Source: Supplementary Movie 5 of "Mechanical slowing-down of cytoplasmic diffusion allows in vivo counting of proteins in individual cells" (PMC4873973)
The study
The authors built a microfluidic chip (MACS) in which live Escherichia coli are trapped between a glass coverslip and a flexible PDMS membrane pushed down by a pressurised valve. They test how this pressing affects cells and the movement of fluorescent proteins in the cytoplasm.

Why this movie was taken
It is a fluorescence recovery after photobleaching (FRAP) recording of E. coli trapped in the chip at a valve pressure of 20 psi; a companion movie shows FRAP in a cell on an agar pad without applied pressure. The cells express a freely cytoplasmic fluorescent protein (GFP or RFP; which one is used here is not stated), shown in grey: brighter means more unbleached protein. A focused laser pulse (100 ms in the methods) is aimed at one pole and appears as a brief bright spark at the 12 o'clock position; epi-fluorescence imaging follows the cell. One panel. Playback is in real time, effective magnification 150×; frame interval and scale bar are not given.

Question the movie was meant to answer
After one pole is bleached, how does the fluorescence along the pressed cell change, and over what time?

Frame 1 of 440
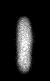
This E. coli cell is one continuous compartment: an envelope of two membranes and a stiff peptidoglycan wall encloses a cytoplasm crowded with ribosomes, proteins and the nucleoid. The fluorescent protein has no known binding partner there, so it should wander by thermal diffusion alone; in unpressed E. coli, other work puts GFP at several µm²/s, enough to cross a cell a few micrometres long in about a second or less. The laser will irreversibly destroy fluorophores at one pole. Because new synthesis and chromophore maturation take minutes, any quick refilling must come from intact molecules arriving from the rest of the cell, with a matching loss there. The experiment asks whether squeezing at 20 psi, which could flatten the cell or concentrate its cytoplasm, slows that exchange.

The cell is still in its pre-bleach state: protein fills the rod from pole to pole, with no dark pole, no constriction and no sign of leakage into the surroundings. Signal is strongest around midcell and weaker toward the pole to be targeted, probably reflecting cell thickness or uneven illumination rather than a standing concentration gradient, which diffusion would erase. The fine speckle is mostly camera noise, not protein clusters.

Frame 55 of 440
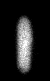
The cell did not visibly change: its cytoplasmic protein still fills the rod from pole to pole, and the bleaching pulse has not yet left its mark. The cell keeps the same length, width and outline, so the envelope is probably bearing the 20 psi load without progressive flattening or rupture. Its overall signal stays about level, so imaging light is causing little obvious bleaching and no large loss of protein through the membranes is apparent.

The dimmer poles and brighter midcell persist throughout, which fits a fixed cause such as cell thickness or illumination, while the speckle reshuffles between frames as noise would. This steady pattern does not mean the molecules are still. Diffusion at equilibrium carries equal numbers each way, so exchange stays invisible until the laser makes one pole different. This is the baseline for judging any later loss and refilling.

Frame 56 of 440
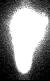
The bleaching laser is now striking the targeted pole, driving the fluorescent protein there through rapid excitation cycles. With each cycle an excited chromophore can react, often with oxygen, and go permanently dark, so this burst of light is probably the moment the pole loses its intact molecules. The cell has not swollen or gained protein: the glare is broadest around that pole and spills past the envelope because the camera is saturated.

The far half also saturates but keeps its rounded cell outline, so protein there is probably being excited too, by the beam's weaker skirts or scattered light. Some bleaching may therefore reach beyond the pole. Molecules also move during the pulse: at the several µm²/s known from unpressed cells, a protein drifts roughly 1 µm in 100 ms, carrying bleached molecules out and fresh ones into the beam. The glare hides how far this has gone.

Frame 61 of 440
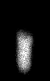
The cell now holds two unequal pools of the same protein: intact molecules fill the far two-thirds, while the targeted third contains almost none that still fluoresce. The laser glare lasted five frames and contracted throughout, with the steepest drop at its start, which probably shows fluorophores being used up under constant laser light, although fading laser power could contribute. When the light stopped, the darkened end was revealed.

The cell probably has not shortened or lost that pole. Its far end stays in place with its rounded outline, and no protein spills out, so the dark region is most likely still cytoplasm full of bleached molecules. The boundary fades over roughly a tenth of the cell's length, as expected from the beam's edge, optical blur and molecules crossing during the pulse. The far third keeps about 99% of its earlier signal, so stray bleaching hardly reached it, even though it glowed during the pulse. The cell as a whole lost about 30% of its intact protein. Refilling has barely begun, and this steep gradient should now drive net flow of intact protein toward the dark pole.

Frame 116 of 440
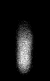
Intact fluorescent protein is now diffusing into the bleached pole while bleached molecules wander the other way, so the steep boundary relaxes into a long gradient. The boundary first lost its uneven, slanted edge across the cell's width, within about 10–15 frames, then softened more slowly along its length, as expected if diffusion erases short-range differences first. The pole's rounded tip has become faintly visible, at about 5% of its original signal, supporting the view that it remained attached, intact cytoplasm.

The cytoplasm beside the old boundary dimmed as the tip gained signal, which fits two-way exchange rather than new synthesis or recovery of bleached fluorophores. The smooth slope gives no sign of a septum or other sharp barrier. Mixing is far from complete: the targeted third holds about a quarter of its original signal and the far third still about 96%. In the companion recording, an unpressed cell nearly twice as long is already almost even at the same number of frames after bleaching. Protein in this pressed cell therefore probably moves much more slowly, perhaps through greater crowding or a flattened, narrower path.

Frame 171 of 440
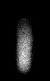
The depletion of intact protein has now reached the far end of the cell, so the far half is supplying the bleached pole from its deepest reserves. The far third slips from about 96% to 93% of its original signal, while the targeted third rises from about a quarter to a third and the pole shows a rounded tip. The brightest cytoplasm now lies toward the far pole rather than around midcell, where it was before bleaching. The cell's total signal falls by less than 1%, so little of this dimming comes from imaging light.

The sharp boundary is gone, but the gradient is not yet shallow: intact protein climbs steeply through the bleached end and levels off in the far half. Diffusion theory predicts that short-range differences vanish first, leaving a cell-length gradient whose decay time rises with the square of cell length. Further recovery should therefore be gradual even if each molecule moves as freely as before. The tip's reappearance within the original outline fits refilling rather than growth. The bleached pole is still clearly dimmer, so mixing is unfinished, but no part of the cell appears cut off from exchange.

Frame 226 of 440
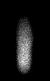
Intact protein is still flowing from the far half into the bleached pole. Over this interval the targeted third rises from about 33% to 38% of its original signal, the tip alone from about 16% to 24%, and the far third falls from about 93% to 88%. These matched changes are hard to see in single noisy frames but clear when neighbouring frames are averaged. Net flow follows the concentration slope, and the brightest cytoplasm still lies toward the far pole, so mixing remains incomplete.

The remaining slope is smooth, with no step where the bleached zone ended. A large bound fraction would tend to preserve that edge, so slow movement of mostly mobile protein fits better. The cell is roughly four widths long and may be flattened wider than normal, so it is probably longer than 4 µm. At the 3–14 µm²/s reported for GFP in unpressed cells (PMC3182251), a slope across a cell of about 5 µm should fade in about a second or less. If the laser pulse lasted 100 ms, its five frames of glare put this moment at least three seconds after bleaching, suggesting slowed diffusion, though the frame rate is inferred.

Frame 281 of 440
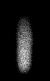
The cell keeps redistributing its protein at about the pace of the previous interval: the targeted third gains from about 38% to 44% of its original signal, the tip reaches about a third, and the far third gives up a similar share, from about 88% to 84%. Intact protein is still richest toward the far pole and declines smoothly to the bleached tip, so mixing has not finished. A cell-length slope drives only a weak net flow, which the flicker between neighbouring frames easily hides.

The remaining slope is a real imbalance rather than the pole's original dimness: each region is compared with its own brightness before bleaching, and the targeted third still has only about half the relative signal of the far third. This persistence fits slow diffusion through a crowded cytoplasm. No bleach edge survives to mark a firmly held pool. The outline holds steady and no protein appears outside, so ongoing flattening or leakage is unlikely to be setting this pattern.

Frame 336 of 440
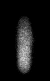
Intact protein continues to move into the bleached pole, somewhat more slowly: the targeted third rises from about 44% to 46% of its original signal and the tip from about 32% to 39%, while the far third falls from about 84% to 81%. The outline and total signal hold nearly steady, so neither leakage nor strong imaging bleaching is masking a recovery.

A single freely diffusing population, once reduced to a cell-length slope, should lose about the same fraction of that slope in each equal interval. Here the slope loses roughly an eighth, against nearly a fifth in the interval before. That could be measurement scatter, or a slower share of molecules beginning to lag behind a faster one. Crowding that varies from place to place under the membrane could produce the same lag. One interval cannot separate these, but the smooth slope still argues against a sealed barrier or a firmly immobilised pool with a sharp edge.

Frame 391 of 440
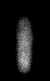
The cell is still levelling its protein: the targeted third gains from about 46% to 49% of its original signal and the tip from about 39% to 43%, while the far third falls from about 81% to 77%. The outline is unchanged, and intact molecules remain richest in the far half.

The cell-length slope loses nearly a fifth of its size in this interval, at least as much as in earlier ones. A slow or trapped share of protein should make the decay drag more and more, and it does not, so a single, uniformly slowed population remains the simplest reading. The bleach edge disappeared earlier than this slope because spreading an edge over a short distance takes far less time than evening out a whole cell; no second population is needed to explain that order. Some of the far half's dimming is slow bleaching by the imaging light, since the cell's total signal also slips by about 1%, but that cannot brighten the bleached pole. Local differences in crowding, for example around the nucleoid, remain possible but are not needed.

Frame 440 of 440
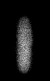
The cell ends the recording still incompletely mixed but still mixing: over this last interval the targeted third rises from about 49% to 53% of its original signal and the far third falls from about 77% to 72%. The brightest cytoplasm now spreads over a broad plateau from midcell into the far half. The remaining imbalance is real, because each region is compared with its own brightness before bleaching.

What stands is slow exchange. The cell-length slope fades by about two-thirds in roughly 300 frames, whereas in the unpressed companion cell, nearly twice as long, it does so in about 15. Since this time should rise with length squared, protein here probably diffuses tens of times more slowly, if both recordings share frame rate and scale. Other work also reports that compression strongly slows cytoplasmic diffusion (PMC6200837). The envelope kept its outline and leaked no visible protein, so the cytoplasm probably stayed continuous but became a slower medium, perhaps through water loss and crowding, which neither movie measures.

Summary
An E. coli cell is a single crowded compartment, so a fluorescent protein that binds nothing should spread through it by diffusion. Before bleaching (frames 1–55), protein filled the pressed cell from pole to pole. The laser struck at frame 56, and by frame 61 roughly the targeted third of the cell was dark, with a steep edge, while the far third kept about 99% of its signal. By frame 116 that edge had softened, and by frame 171 a smooth gradient ran along the cell as the far half lost intact protein to the bleached pole.

Levelling then continued in every interval to the end. From frame 171 to the last frames, the targeted third rose from about 33% to 53% of its original signal and the far third fell from about 93% to 72%. Total signal fell only slowly, about as expected from imaging light. The outline stayed steady, with no visible leak.

Timing is uncertain. The glare lasted five frames, so a 100 ms pulse would mean about 20–33 ms per frame, and recovery was followed for roughly 8–13 seconds.

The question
Intact protein moves from the far half into the bleached pole, turning a sharp step (frame 61) into a smooth gradient (frame 171) that keeps shrinking but is not gone at frame 440, when the targeted third has about three-quarters of the far third's relative signal. The gradient fades by about two-thirds in roughly 300 frames, perhaps 6–10 seconds.

In the companion movie, an unpressed cell on an agar pad and nearly twice as long does this in about 15 frames and is close to even within about 50. Because diffusion time rises with length squared, protein in the pressed cell probably moves tens of times more slowly, if the two recordings share frame rate and scale; their equal five-frame pulses support the shared frame rate. With one cell of each kind, this points to pressing as the cause without proving it. Other work also reports strong slowing of cytoplasmic diffusion in compressed E. coli (PMC6200837).

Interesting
1. The late levelling does not stall (frames 171–440). One slowly diffusing population describes most of it, and adding a second hardly improves the description, so a large trapped share is unlikely. Confidence is moderate: the faintest signal is cut off at the display's black level, which makes the bleached end look emptier than it is. Single-molecule tracking would test this.

2. The gradient crosses the whole cell without a step (frames 171–440), so the cytoplasm probably stays continuous, with no closed septum or pressed-shut region. Confidence is moderate, since blur could hide a partial barrier. Bleaching each pole in turn, with a membrane dye, would test it.

3. The pressed cell is about 1.4 times as wide as the unpressed one, if the scales match, and its outline holds while protein moves slowly. It may have reached a stable flattened shape with a more crowded cytoplasm, perhaps after losing water, as others have suggested (PMC6200837). The steady outline is clear, but these are different cells, and height and volume are unseen. Measuring volume, a crowding sensor and FRAP in the same cell as pressure is raised and released would test both cause and reversibility.

